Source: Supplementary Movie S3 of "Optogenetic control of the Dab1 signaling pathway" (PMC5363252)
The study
The authors fuse Dab1, an intracellular adaptor protein of the Reelin pathway, to Cry2olig, a plant protein domain that oligomerizes in blue light, and to a fluorescent protein (opto-Dab1). They illuminate cultured cells globally or locally and examine signaling and cell-edge behavior.

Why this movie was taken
It belongs to the local-illumination experiments in COS7 cells and uses the control construct opto-Dab1 5F-mCherry, which lacks the known sites of Reelin-induced tyrosine phosphorylation. The cell was serum-starved for 16 h. Left panel: opto-Dab1 5F-mCherry (red, confocal, excited at 561 nm). Right panel: bright field of the same field. The white circle marks the spot, about 6.6 µm across, repeatedly irradiated with a 488 nm laser near one cell edge. The printed clock runs from -145 s to 400 s, 5 s per frame; negative times are presumably before irradiation. Scale bar 10 µm.

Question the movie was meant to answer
With the phosphorylation-site mutant, does local blue light change the distribution of the red protein or the shape and activity of the cell edge, and if so where and when?

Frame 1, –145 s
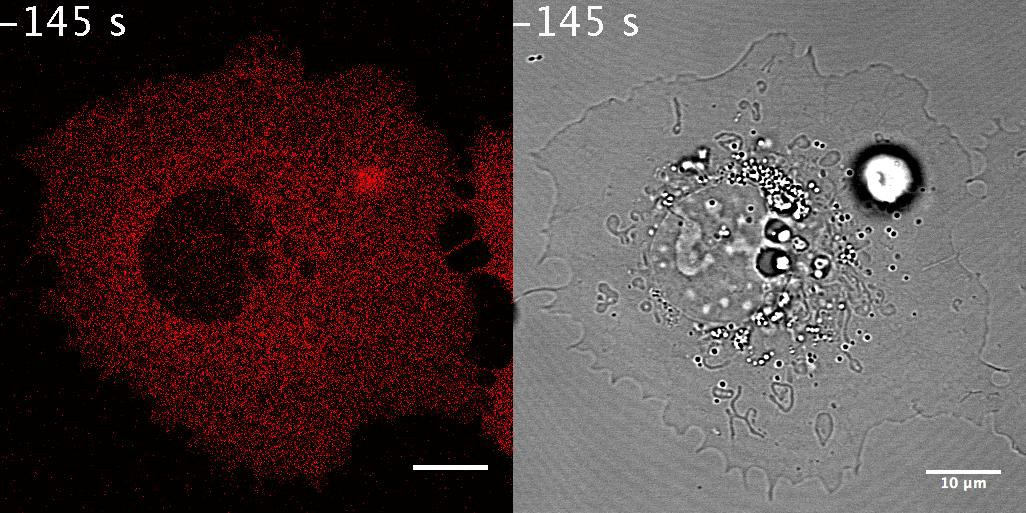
This spread COS7 cell carries a light-switchable signaling adaptor with its known Reelin-responsive tyrosines removed. In neurons, Reelin clusters its receptors and the Dab1 bound to them, Src-family kinases phosphorylate Dab1, and phosphotyrosine-binding partners such as Crk and PI3K relay the signal, partly to the actin cytoskeleton. Cry2olig replaces the receptor step by oligomerizing Dab1 in blue light. Because 5F should cluster but not dock those partners, the experiment tests whether clustering or irradiation alone can move the cell edge.

For now opto-Dab1 5F looks dispersed: mCherry fills the cytoplasm fairly evenly out to the thin margin, without puncta or an enriched edge, and is much weaker in the nucleus, so the fusion is largely kept out of it. The one bright patch coincides with a round refractile body in bright field, so it may be an optical or thickness effect rather than a Dab1 cluster.

The cell is broad and flat, with granules, vesicles and thread-like organelles, probably mitochondria, crowded around the nucleus. Its lower margin forms concave arcs between points, suggesting tension between adhesions, while the upper margin has broader lobes. Whether any edge is advancing or ruffling cannot be judged from one frame; no irradiation circle is shown yet.

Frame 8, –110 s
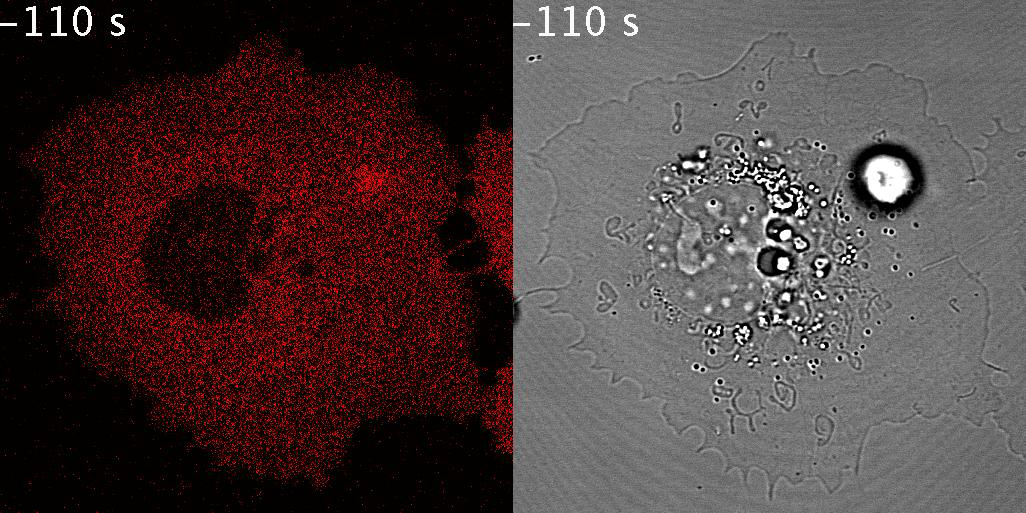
The cell is holding a resting baseline: over these 35 s its margin neither advances nor retracts by an amount I can resolve, and the upper lobes and lower concave arcs keep their positions. This suggests that protrusion and contraction are roughly balanced along a well-anchored edge, as might be expected after serum starvation, although slow or very small edge movements could be missed.

Opto-Dab1 5F remains dispersed and largely excluded from the nucleus. Most bright specks are noise, but one faint mCherry punctum stays put in the lamella between the upper margin and the nucleus; it was there from the start, so it may be a loaded vesicle or a small pre-existing aggregate. No new puncta form. Imaging at 561 nm therefore causes no visible clustering, which fits other work in which 561 nm imaging did not cluster CRY2olig (PMC9418249). The brighter patch stays with the stationary refractile body, consistent with the earlier optical or thickness explanation.

The interior is active: granules beside the nucleus rearrange, and the probable mitochondria bend and change outline, most clearly below the nucleus. Microtubule motors and cytoskeletal fluctuations probably drive this, so organelle movement alone will not count as a light response later.

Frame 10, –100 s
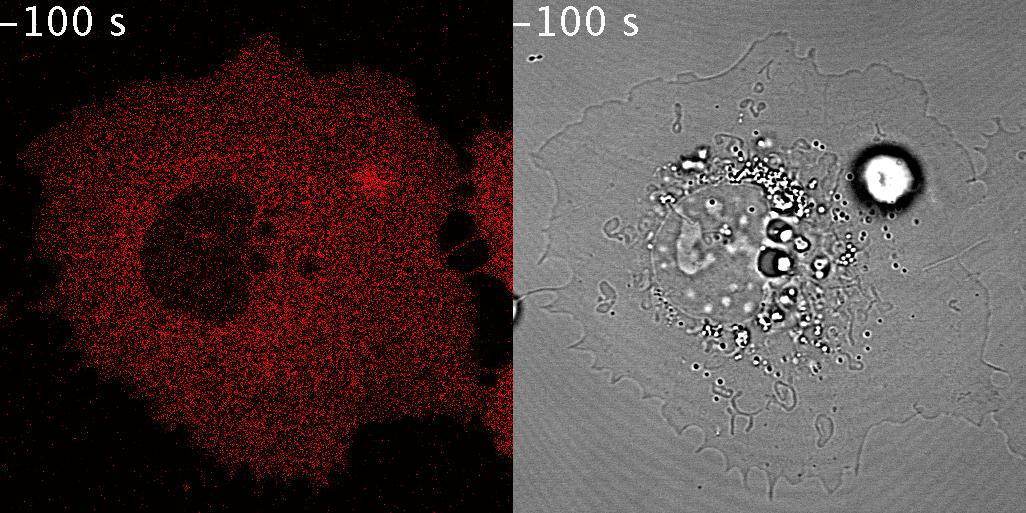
The cell is still at its resting baseline: over these 10 s the margin holds its lobes and concave arcs, and opto-Dab1 5F stays dispersed, with no new puncta beyond the single faint one already present and no edge enrichment.

The fusion protein does show the cell's fine structure better now. Round gaps beside the nucleus match the large refractile bodies in bright field, probably vacuoles or lipid droplets, so these appear to displace the cytosol rather than Dab1 redistributing around them. A thin mCherry-containing strand spans the gap toward the neighbouring cell. It probably did not just grow: a straight line lies there in bright field in both frames, and faint signal was already present. A slight focus change or sampling noise could explain its clearer appearance. It may be a retraction fibre or a thin cell-cell bridge, which this movie cannot distinguish.

Perinuclear granules and the thread-like organelles below the nucleus keep shifting, as expected of ongoing transport.

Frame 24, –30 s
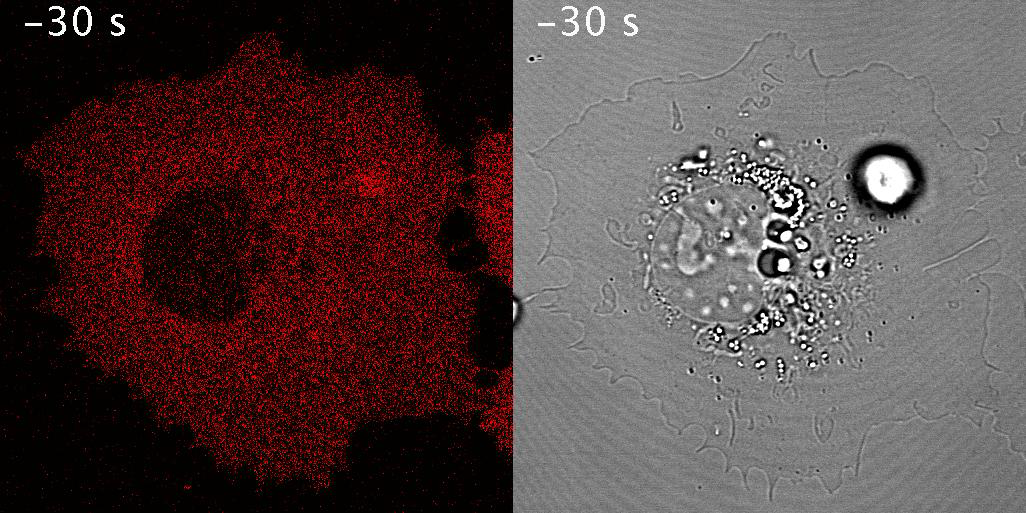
The cell keeps its resting balance through another 70 s: its main lobes, concave arcs and adhesion-like points stay where they were. Along the upper margin to the nucleus's left, the lamella reshapes slightly: small steps shift, and one lobe creeps outward by about 0.2 µm. This adds up to no clear advance, so it probably reflects ordinary local actin turnover and sets the scale a light response must exceed.

Opto-Dab1 5F remains dispersed and largely cytoplasmic, with only the one faint, stationary punctum persisting. The strand toward the neighbour is less distinct again while the line in bright field persists, supporting focus or sampling noise rather than growth.

Inside, granules regroup along the lower nuclear border, probably carried by motors. A probable mitochondrion above the nucleus changes from a bulb-ended rod to a tapered wedge almost in place, suggesting shape change or slight tilting rather than long-range transport. Intracellular traffic is thus active while the periphery stays quiet.

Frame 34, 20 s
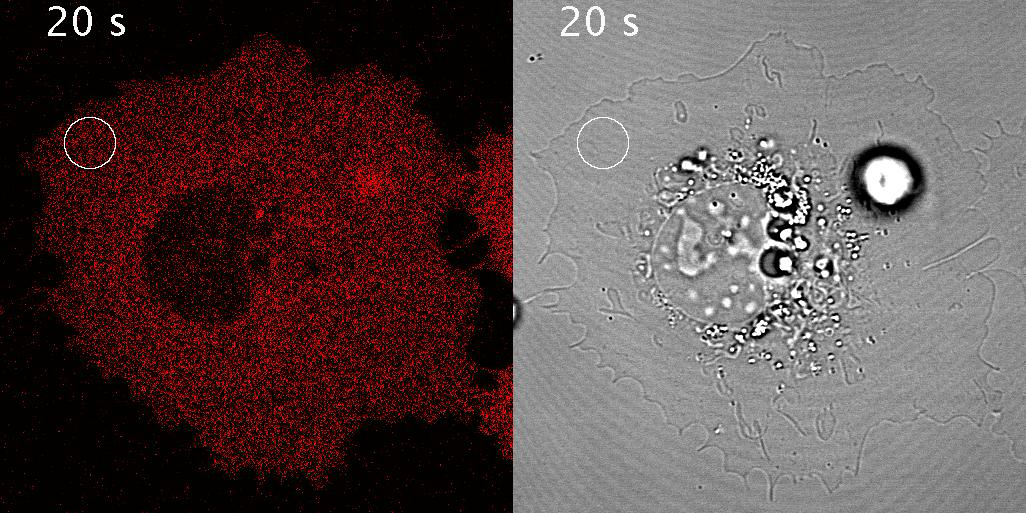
Opto-Dab1 5F is beginning to collect where blue light has reached the thin lamella beside the upper margin. Relative to distant cytoplasm, the mCherry signal in the spot is unchanged at 5 s but about 20% above its pre-irradiation level at 15 and 20 s, more than baseline or other parts of the cell vary. The gain is faint to the eye and forms no resolvable puncta, as expected if Cry2olig is making small oligomers that slow arriving molecules. The edge has not responded: the bright-field outline keeps its corner and small steps, with no ruffle, protrusion or retraction beyond resting fluctuations. A few bright specks beside the nucleus, well away from the spot, appear only now and need to persist before they count as clusters.

Between 0 and 5 s organelles jump all over the cell: the wedge above the nucleus becomes a short oval, and threads and granules below the nucleus are rearranged. The change is about as large as ordinary motion over some 50 s of baseline, so an unrecorded pause before irradiation is the likeliest cause, rather than Dab1 signalling.

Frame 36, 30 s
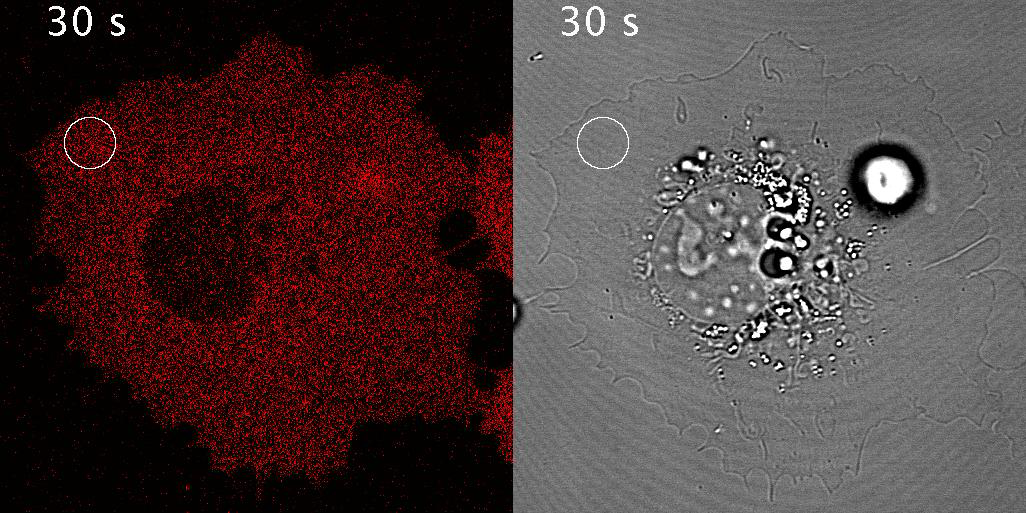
Opto-Dab1 5F is now clearly accumulating in the irradiated lamella. Its mCherry signal in the spot reaches about 1.5 times the pre-irradiation level by 30 s, relative to the rest of the cytoplasm, and has risen in every frame since 20 s. Distant cytoplasm does not brighten with it, so light-driven capture explains the gain better than a focus shift, even though focus does drift: the thin strand to the neighbour becomes clearer in the mCherry signal as thread-like organelles left of the nucleus fade in bright field, mostly between 25 and 30 s. The deleted tyrosines are not needed for this, as expected if Cry2olig does the oligomerizing. A weaker increase in the adjoining lamella suggests that some activated molecules already leave the spot, or that some blue light falls outside it. No discrete puncta are resolved.

The edge shows no mechanical response. The pointed corner, small steps and neighbouring concave arc keep their positions without a ruffle, advance or retraction, so the local balance of actin assembly and contraction appears undisturbed.

The specks beside the nucleus at 20 s do not persist, so they no longer count as candidate clusters.

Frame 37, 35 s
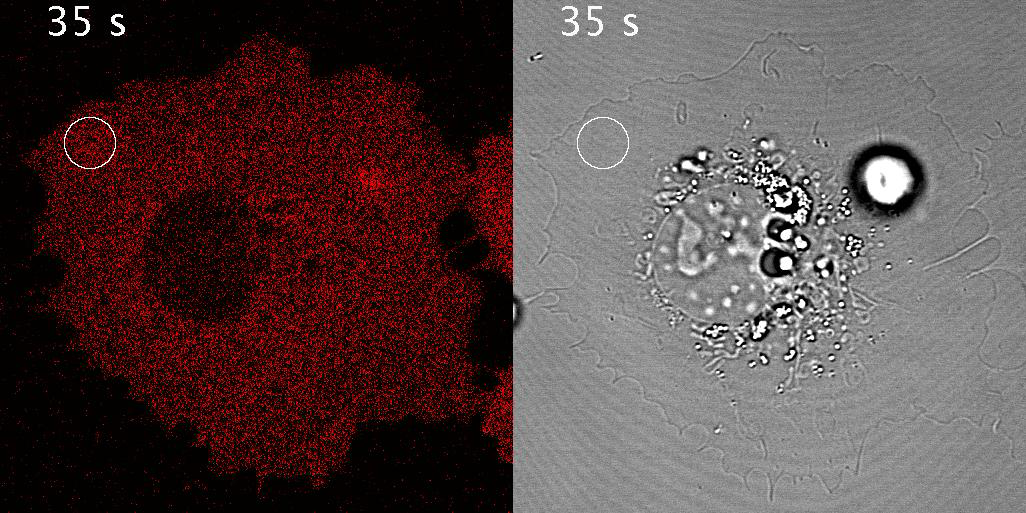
Opto-Dab1 5F keeps accumulating in the irradiated spot, now about 1.6 times its pre-irradiation level relative to distant cytoplasm. The signal grades into the surrounding lamella without discrete puncta. The irradiated lamella nevertheless remains mechanically quiet at 35 s: its corner and the margin beside the spot show no ruffle, advance or retraction beyond resting noise, and the concave arcs farther down the cell also hold. Oligomerization has therefore not shifted the local balance between actin protrusion and contraction so far.

Inside, thread- and ring-like organelles left of the nucleus become visible again, including a long thread below and to its left. The probable mitochondrion above the nucleus again shortens from a tapered body to an oval. Such back-and-forth changes fit organelles bending or tilting through a shallow focal plane, so the earlier shortening around irradiation onset looks even less like a light response. Granules below the nucleus also rearrange slightly, consistent with continuing motor-driven transport.

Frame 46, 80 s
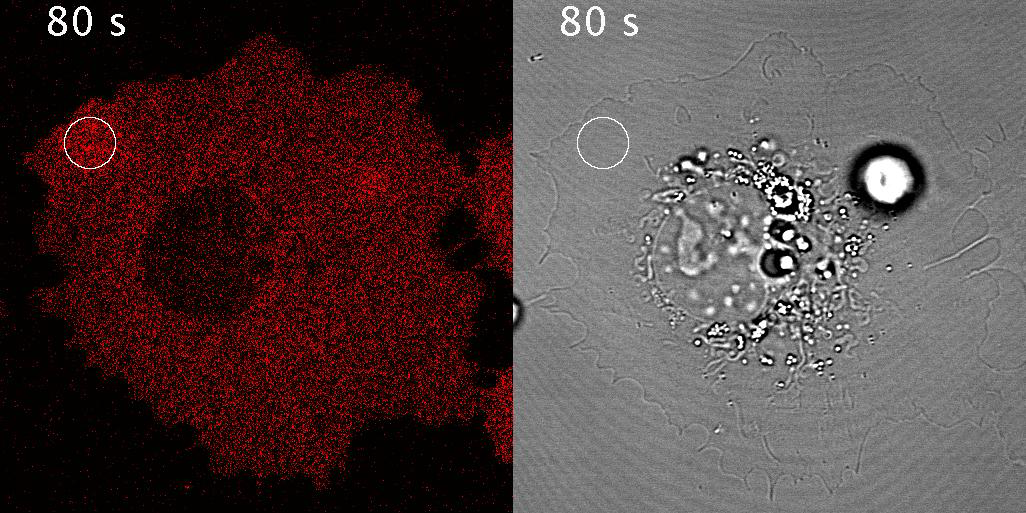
Opto-Dab1 5F keeps accumulating where blue light falls. Its mCherry signal in the spot rises steadily from about 1.6 to 2.3 times the pre-irradiation level, relative to distant cytoplasm, by 80 s, and the adjoining lamella and corner brighten more weakly. Cry2olig probably joins the fusions into slowly diffusing oligomers, while mobile molecules keep arriving from nearby cytoplasm and become trapped. The weaker surrounding gain probably comes from oligomers or activated molecules spreading, or from stray blue light. Oligomers may also hold the membrane better through Dab1's lipid- and receptor-binding PTB domain, but that is a guess. No discrete puncta are resolved.

The edge does not clearly follow. In bright field, the margin beside the spot keeps its corner and steps without a ruffle; a lobe just above the spot stands about 0.2 µm farther out, no more than it crept before irradiation. So far, clustering without the known tyrosines, together with the irradiation itself, does not visibly drive edge movement.

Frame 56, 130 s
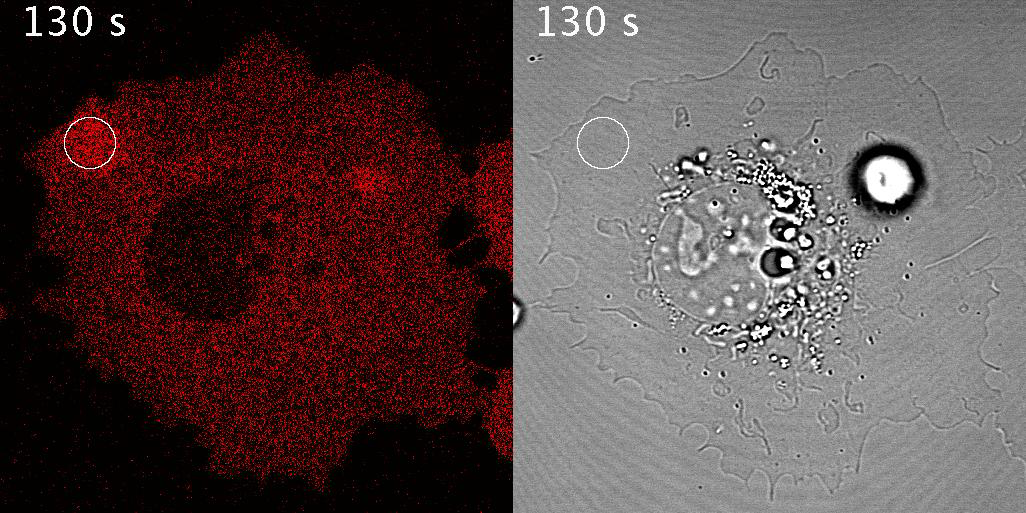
Opto-Dab1 5F keeps accumulating in the irradiated lamella, so capture by light-driven oligomers still outpaces escape. Its mCherry signal builds gradually from 80 s to about 2.8 times the pre-irradiation level by 130 s, with a weaker skirt toward the nearby margin. That skirt could be oligomers or activated molecules diffusing out, or stray blue light. The pool is also turning finely mottled: submicron denser patches start to recur in the same places from frame to frame, which noise would not do, so part of the protein is probably in clusters that barely move.

The edge shows no ruffle or retraction, and the corner, steps and distant concave arcs hold position. The small lobe just above the spot creeps outward, to about 0.4 µm beyond its pre-irradiation line, slightly more than it moved at rest. This is far from a protrusive response, and it could be ordinary actin turnover or a weak local effect.

Thread- and ring-like organelles sharpen across the cell around 95 s, together with the margin's outline and the vacuole gaps in mCherry. A focus shift explains this better than signalling, but cannot explain the spot-confined enrichment.

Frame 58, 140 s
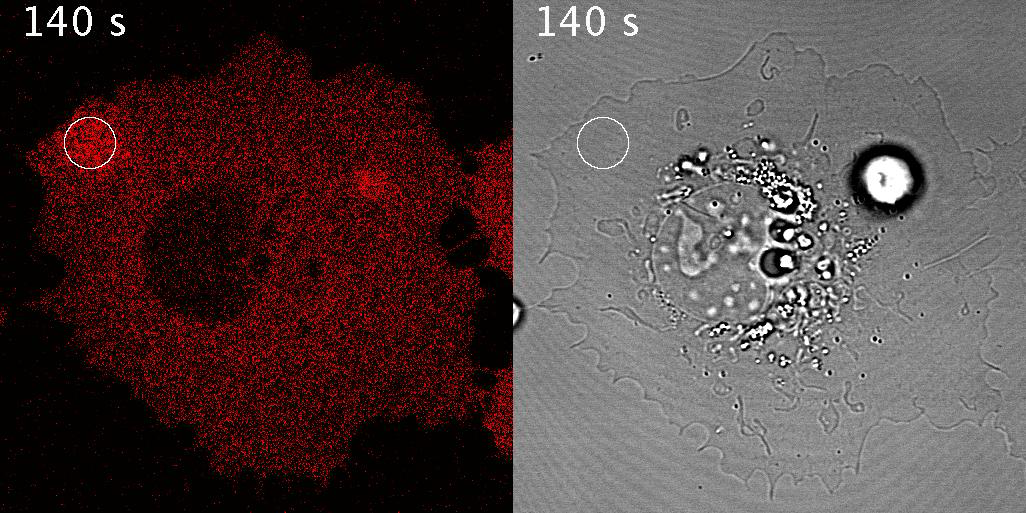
The irradiated lamella holds its enriched pool of opto-Dab1 5F without a measurable further rise over these 10 s, too short a time to tell a change in capture or escape from noise. The finely mottled patch keeps its weaker skirt toward the nearby margin.

The mCherry outline above the spot looks fuller and rounder at 140 s. Part of this is brighter protein, but the bright-field margin agrees that the small lobe there stands about 0.4 µm farther out than before irradiation. It does not move resolvably during these 10 s, and the corner and steps beside it stay in place without a ruffle, so this is at most a slow, very small protrusion.

A thread, probably a mitochondrion, emerges across the upper left of the nucleus between 135 and 140 s. It could have slid or bent there, or just come into focus.

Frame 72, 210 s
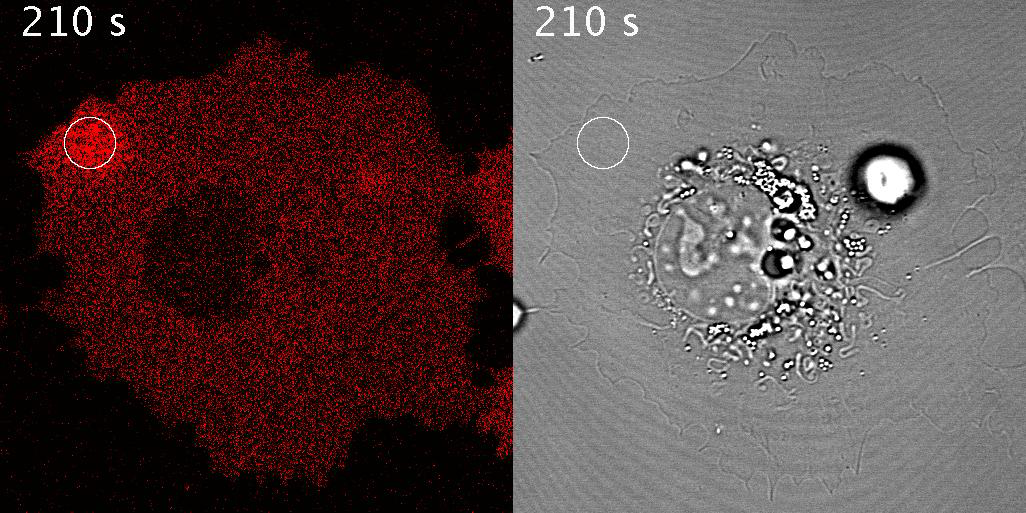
Opto-Dab1 5F is still being captured faster than it escapes. The mCherry signal in the spot climbs through 165 s to about 3.7 times its pre-irradiation level by 210 s, and the enriched zone extends well beyond the circle into the adjacent margin, corner and cell interior, probably because oligomers or light-activated molecules spread, or because some blue light scatters. Within the spot, submicron patches now keep their places for 50 s or more. Freely diffusing oligomers would blur such a pattern within seconds, so many clusters are probably anchored, perhaps at the membrane, or too large to diffuse.

The focal plane shifts around 175 s: threads in the outer lamella fade while those around the nucleus turn bright. The mCherry patch at the refractile body also weakens, supporting its optical or thickness origin, whereas the irradiated pool persists, as expected of real protein accumulation.

The small lobe above the spot becomes more pointed in mCherry, and the bright-field line moves with it, to about 0.6 µm beyond its pre-irradiation position by 210 s. This is a real but tiny advance at a few nanometres per second, without a ruffle, and the rest of the margin beside the spot does not join it. It may be a weak effect of clustering or light, or ordinary lobe turnover.

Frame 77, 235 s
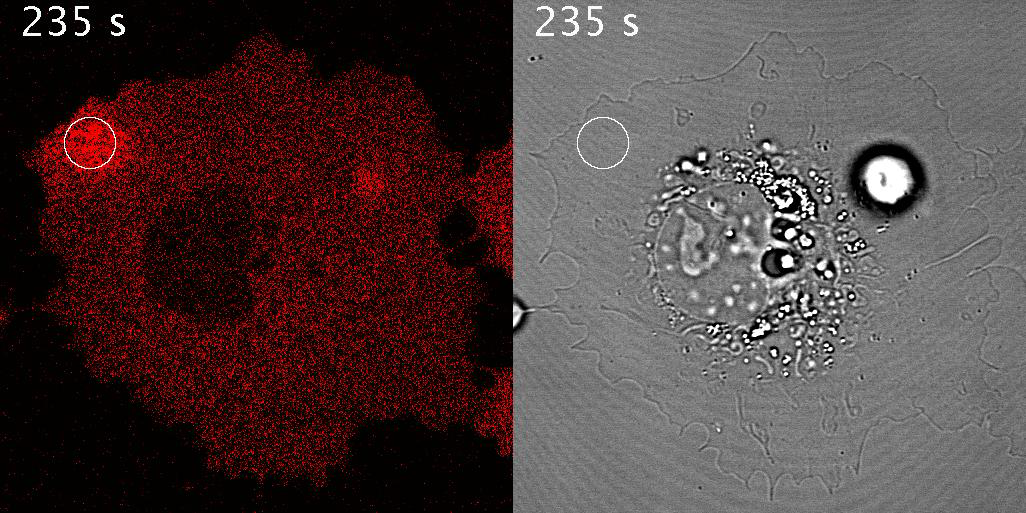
Opto-Dab1 5F gains only slightly more in the irradiated lamella from 210 to 235 s, so net capture is slowing, although this is short for judging a plateau. The diffuse skirt toward the margin persists, and the mottled pattern in the spot stays in register, as expected of clusters that hardly move.

The small lobe above the spot is now drawing back: it is blunter in mCherry, and the bright-field line has receded to roughly 0.4 µm beyond its pre-irradiation position. The slow advance has thus not been sustained even though the protein pool is as dense as ever, which argues against clustering steadily pushing the edge. The corner and steps stay in place, with no ruffle.

Lamellar threads and vesicles emerge and the nuclear texture fades, so focus is drifting back toward the thin lamella. The patch near the refractile body returns over the same period, supporting an optical or thickness origin, whereas the irradiated pool persists through both shifts.

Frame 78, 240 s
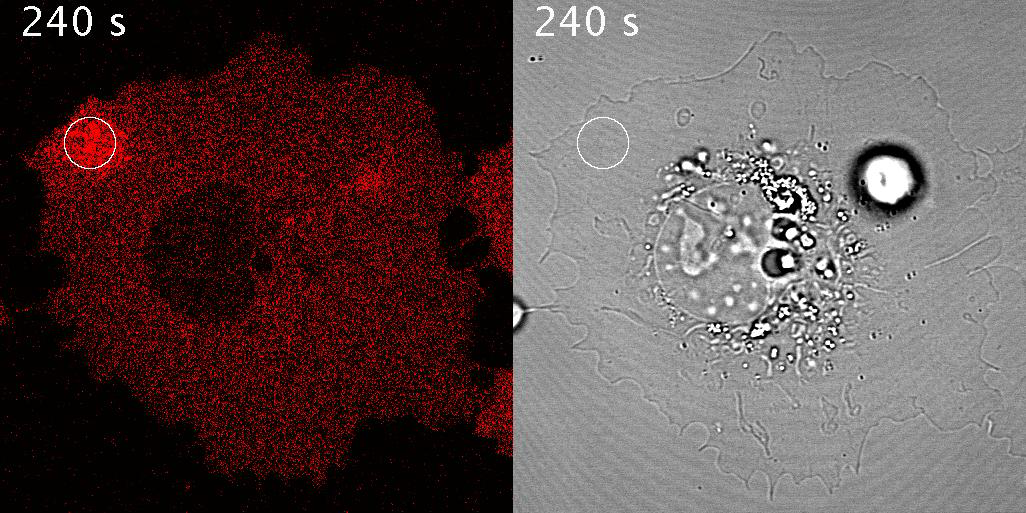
The irradiated lamella keeps its enriched, mottled pool of opto-Dab1 5F over these 5 s, with no measurable gain or spread; one frame is too short to show the slow net capture. The edge does not move either: the lobe above the spot looks slightly sharper in mCherry, but the bright-field margin keeps its steps and concave arc without a ruffle or new advance.

Elsewhere the cell appears to change mainly because focus continues toward the thin lamella. Thread-like organelles left of the nucleus, probably mitochondria, emerge almost in place, while a vacuole's gap beside the nucleus and the nuclear border become crisper in mCherry. Some bending may contribute, but such changes also occurred before irradiation, so they are not evidence of Dab1 signalling.

